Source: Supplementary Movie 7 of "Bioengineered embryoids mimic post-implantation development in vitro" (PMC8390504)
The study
The authors make aggregates of mouse embryonic stem cells (ESCs, forming the epiblast-like or EPI part) and of mouse trophoblast stem cells (TSCs) in hydrogel microwells. They join one of each at 72-75 h in a low-attachment well to form an "EpiTS embryoid", and study how tissue architecture and signalling affect its development.

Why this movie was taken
It is the untreated control for a set in which other embryoids received Dkk1, Lefty or Noggin (WNT, TGF-β and BMP inhibitors) from 96 to 120 h. The EPI part was epithelialized (grown with Matrigel); starting numbers were about 100 ESCs and 100 TSCs per well. Medium is N2B27. Grey is brightfield; red is the T/Bra:mCherry reporter in ESC-derived cells; green is GFP in the TSCs. Single panel, one frame every 2 h; the printed clock (hours of culture) runs from 98 to 186 h, although the legend says until 168 h. Scale bar 200 µm. The first frame is a smaller field with a black border.

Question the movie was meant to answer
Without inhibitors, when and where is T/Bra expressed, and what happens to the size and shape of the embryoid and its two parts?

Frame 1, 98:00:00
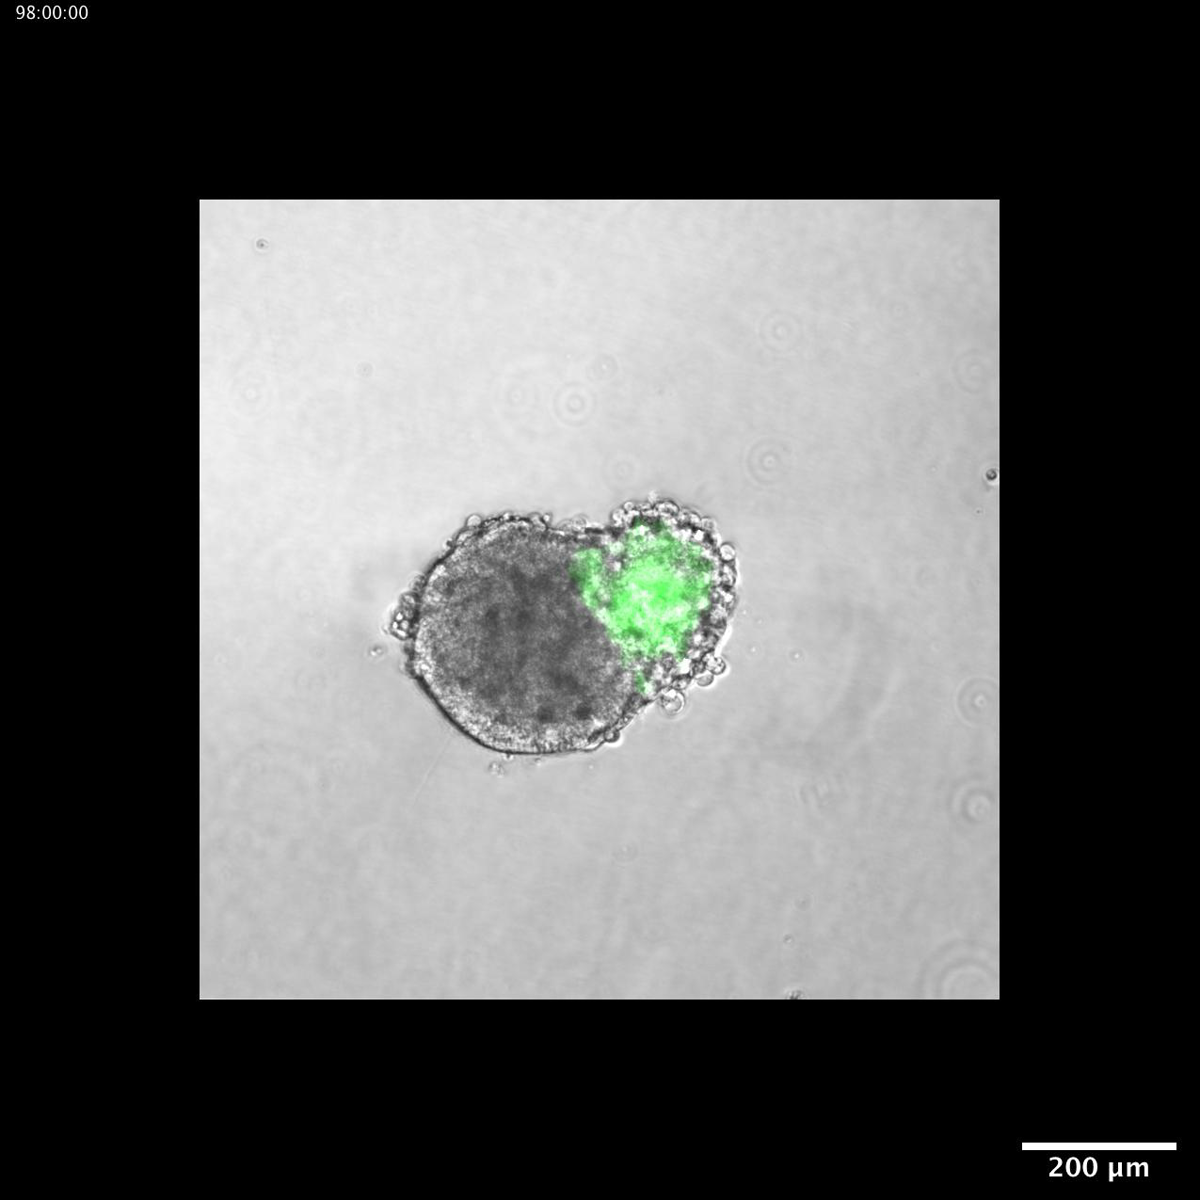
This embryoid rebuilds the early post-implantation pairing of epiblast and extraembryonic ectoderm. The ESC-derived EPI part is a pluripotent epithelium that can form mesoderm and axial tissue, and the GFP-labelled TSCs stand in for its trophoblast neighbour. In the mouse embryo, epiblast Nodal helps maintain the trophoblast, which returns BMP4. BMP4 induces Wnt3 in the epiblast, and WNT with Nodal switches on T/Brachyury at one side, marking the future posterior and the primitive streak. The movie asks whether a joined pair without visceral endoderm, the embryo's usual source of Dkk1 and Lefty, can confine T/Bra to one region when no inhibitor is added, and whether growth and shape then follow.

At 98 h, about a day after joining, the two tissues adhere over a broad interface but remain sorted, with GFP confined to one pole. The EPI part is the larger, and its smooth, sharp edge fits a cohesive epithelium, though brightfield cannot resolve a lumen through its dense interior. The TSC part is looser, fringed by rounded cells that are probably shedding or dying. No T/Bra:mCherry is detectable, so the EPI cells have probably not yet begun a strong mesodermal response; reporter maturation could hide a very recent start.

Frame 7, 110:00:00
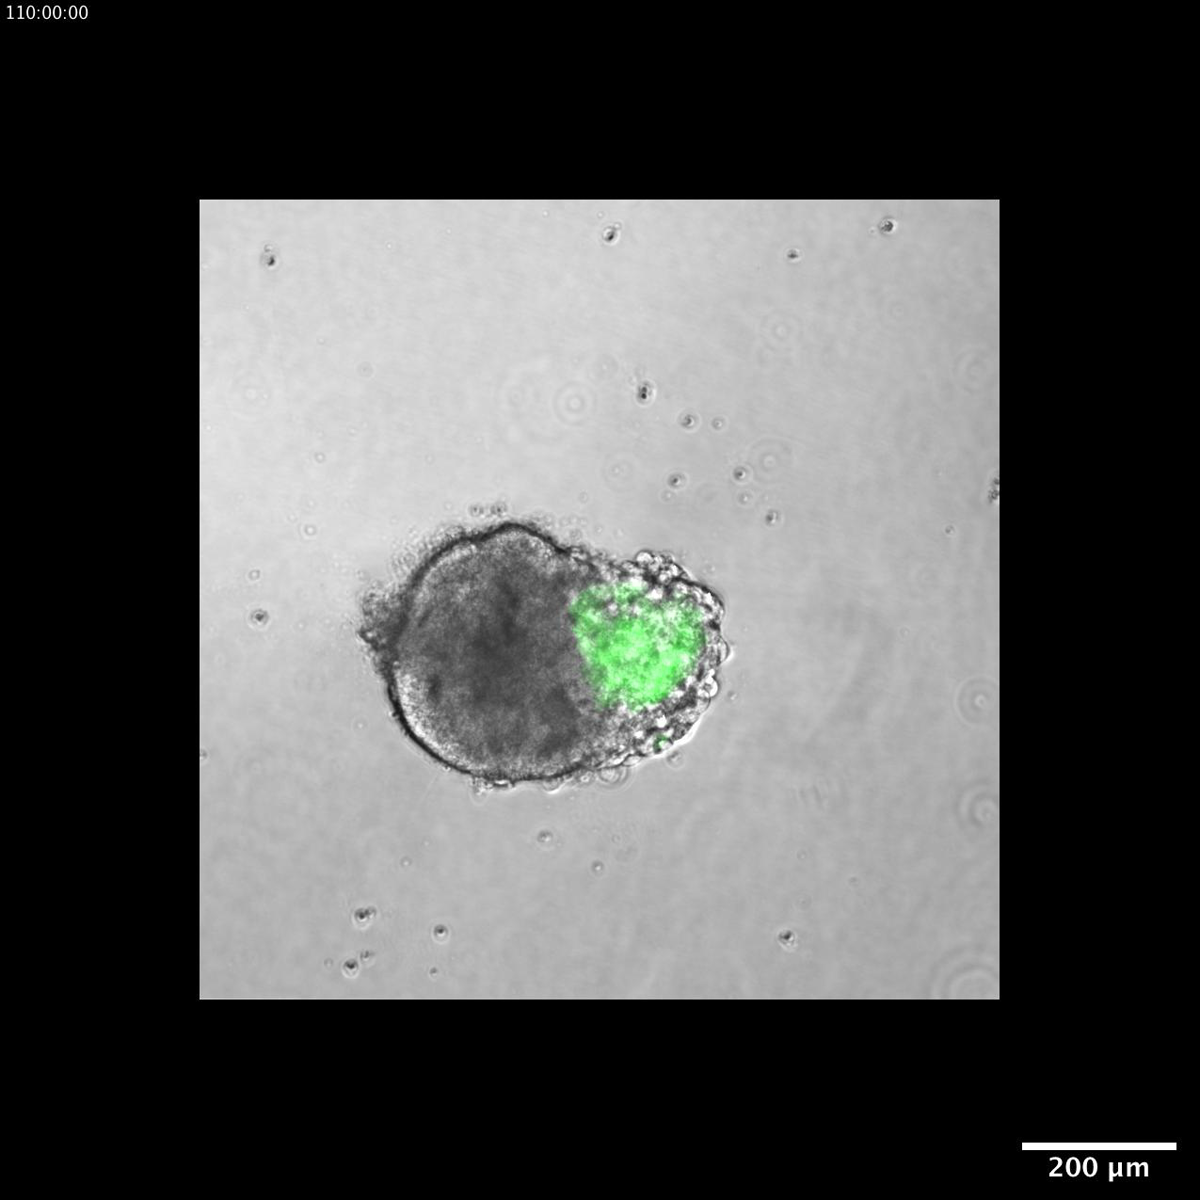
The EPI part is still growing as a cohesive tissue and has not visibly begun mesoderm formation: no T/Bra:mCherry has appeared by 110 h, about 35 h after joining. Contact with TSCs alone therefore does not give rapid detectable T/Bra. The BMP-WNT-Nodal relay may still be building up, or the EPI cells may not yet be competent; this movie cannot separate these. The EPI part has widened by roughly a tenth and keeps a smooth, rounded edge, so proliferation probably adds cells without breaking the epithelium. Shed material collects at its pole away from the TSCs, suggesting some loss alongside growth.

The GFP-positive TSCs draw together into a more compact mass, with no obvious expansion, and stay sorted from the EPI part. The join now has a shallower notch, which would fit stronger adhesion, though slight turning of the embryoid could contribute. The rounded cells around the TSCs mostly remain attached and lack clear GFP, so they may be dying TSCs, but their identity is uncertain.

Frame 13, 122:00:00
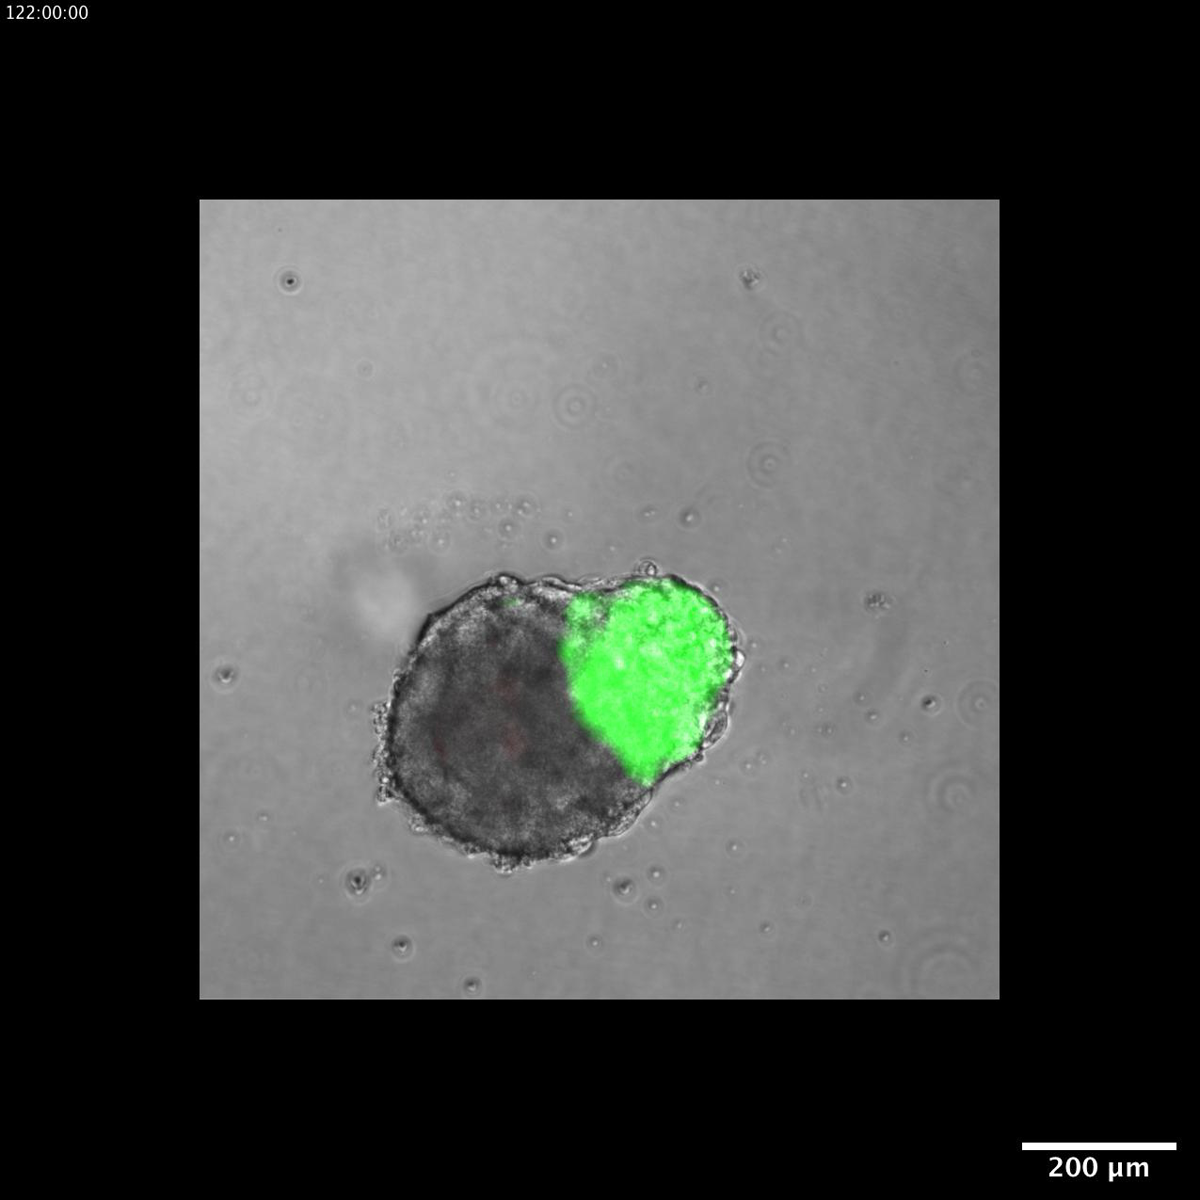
The EPI part may be entering its first T/Bra response: at 122 h a very faint, patchy mCherry signal appears near the centre of its outline, away from the TSC border, at a depth a single view cannot give. A BMP-WNT-Nodal relay could be starting mesoderm specification, but the signal is near background and appears just as image brightness changes, so onset and position remain provisional. No pole is clearly marked yet.

Until 120 h the EPI part enlarged slowly, widening again by roughly a tenth while staying rounded, as expected from proliferation within a cohesive epithelium. The TSC part changed little.

Between 120 and 122 h the embryoid shifts and turns, and most of the rounded cells and the debris at the EPI pole are gone, probably washed off when medium was exchanged. Their loss supports weak attachment. The abruptly brighter, broader GFP cannot be two hours of TSC growth; new orientation and imaging settings probably reveal more of the tissue, so the compaction inferred earlier is uncertain. The two tissues remain joined and largely sorted.

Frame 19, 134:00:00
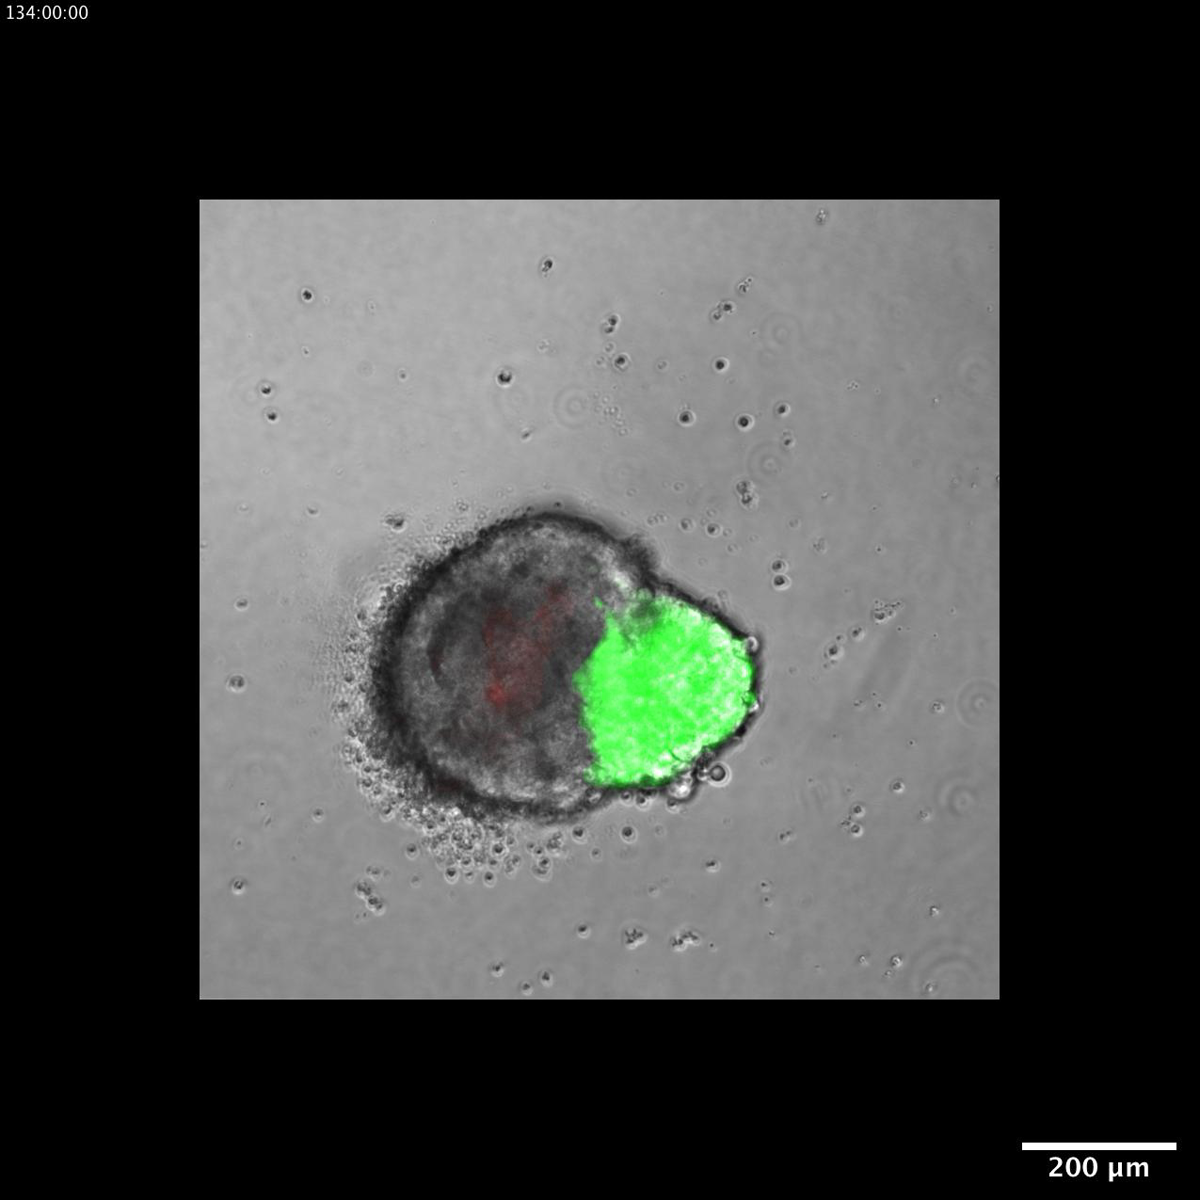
The EPI part has begun a genuine T/Bra response: the provisional signal at 122 h persists, becomes a small central focus over the next hours, and by 132-134 h widens into a patch extending toward one side of the TSC border. More cells are probably switching on T/Bra, perhaps as WNT and Nodal reinforce one another, although reporter build-up or cell movement could also widen the patch. Most of the EPI part remains negative, including much of the tissue beside the TSCs, so T/Bra is regional but not simply strongest at the contact. The patch could lie inside the tissue or on the surface facing the camera.

The EPI part keeps growing and stays rounded: the outline of the whole embryoid gains roughly a quarter in area while the GFP-positive part stays constant, so nearly all the growth is on the EPI side. Defocus thickens its edge and inflates the figure, but about a tenth was already gained by 128 h, when the edge was still fairly sharp. Rounded cells, probably dying, gather around its far pole, so proliferation outpaces this loss. The junction with the TSCs indents again on one side; differential tension or turning could cause this. The TSC part remains compact and sorted, with no clear expansion.

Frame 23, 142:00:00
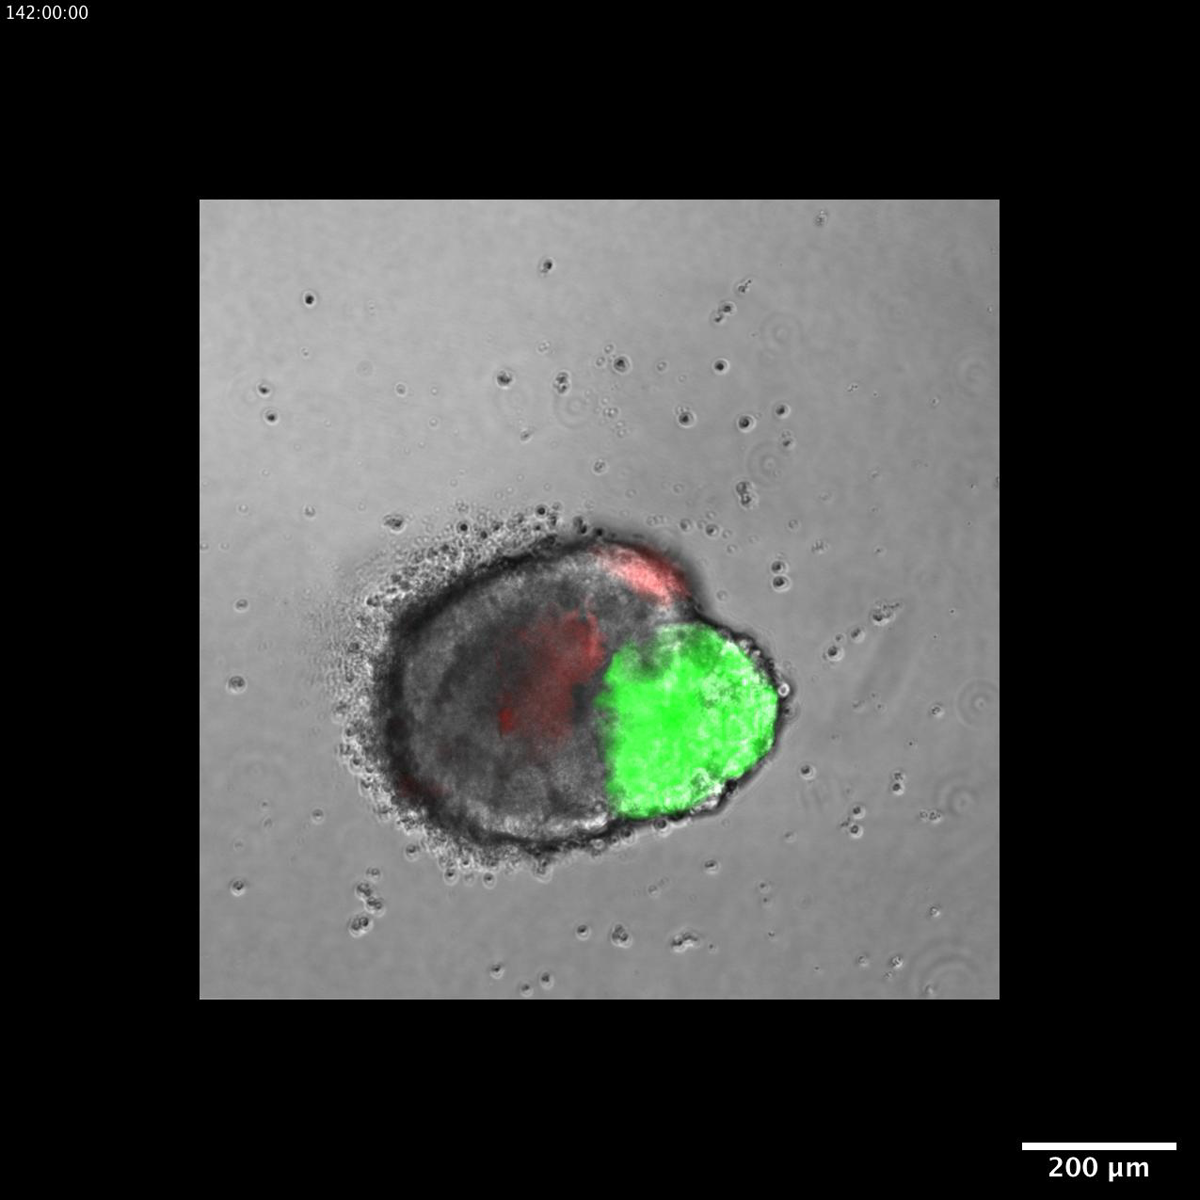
The EPI part now breaks symmetry at its margin: a second T/Bra domain switches on in its outer wall, close to the TSC junction but on one side only. It is absent at 138 h, faint at 140 h and by 142 h brighter than the central patch, while the opposite junction stays negative. The central patch keeps its place relative to the TSCs, so large rotation is unlikely, but slight turning or cells moving into view could contribute to the sudden rise.

One-sided T/Bra beside the trophoblast resembles the proximal-posterior epiblast where the streak begins. TSC-derived BMP may bias the response to this border, with WNT-Nodal feedback probably amplifying one side. The central patch also brightens, spreads to nearly 200 µm long by 136-138 h and reaches the TSC border on the same side, weakening my earlier reading that contact matters little.

The T/Bra-positive shoulder bulges, and the EPI part becomes more oval as it grows: the embryoid outline gains about 14% in area over these 8 h with no increase in the GFP-positive part. Local mesoderm movements could add to the shape change, but none is resolved. The TSC part remains compact and sorted.

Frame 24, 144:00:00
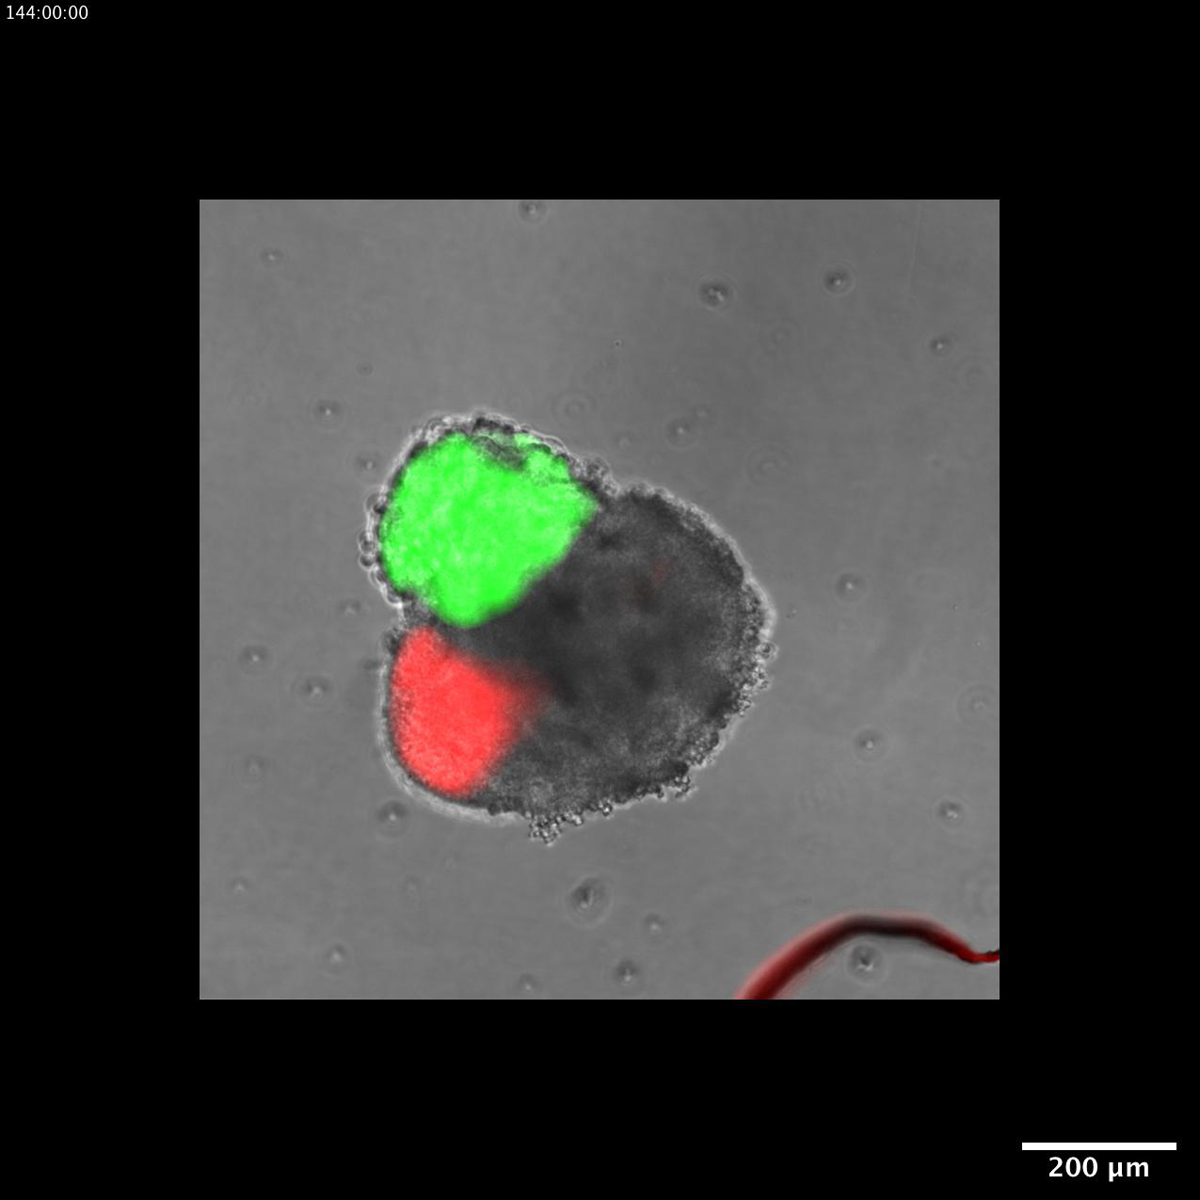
The EPI part holds a single, strongly polarized T/Bra territory: mCherry fills a rounded shoulder about 200 µm across on one side of the TSC junction, while the opposite junction and most of the distal tissue stay negative. This supports one-sided, streak-like specification next to the trophoblast, achieved without added inhibitors. WNT-Nodal feedback could sustain such a domain, but these pathways are not imaged.

So large a domain probably did not form in two hours. The embryoid has swung round by about 135° and lost most of its loose cells, probably during a medium exchange. TSCs, T/Bra shoulder and distal pole still follow in the same order around the outline, so it need not have flipped over; a partial roll or new focus could have brought the shoulder into view and account for much of the roughly threefold rise in mCherry. A change of imaging settings is a weaker explanation, because mCherry in another embryoid of the series, on the same clock, brightens only slightly at this step. With only a faint trace left inside the EPI part, the central patch and "second domain" of my earlier notes may have been one territory seen obliquely.

The positive shoulder bulges beside a cleft at the TSC border, perhaps the start of an outgrowth. The TSC part remains compact and sorted; changes in size cannot be judged across this turn.

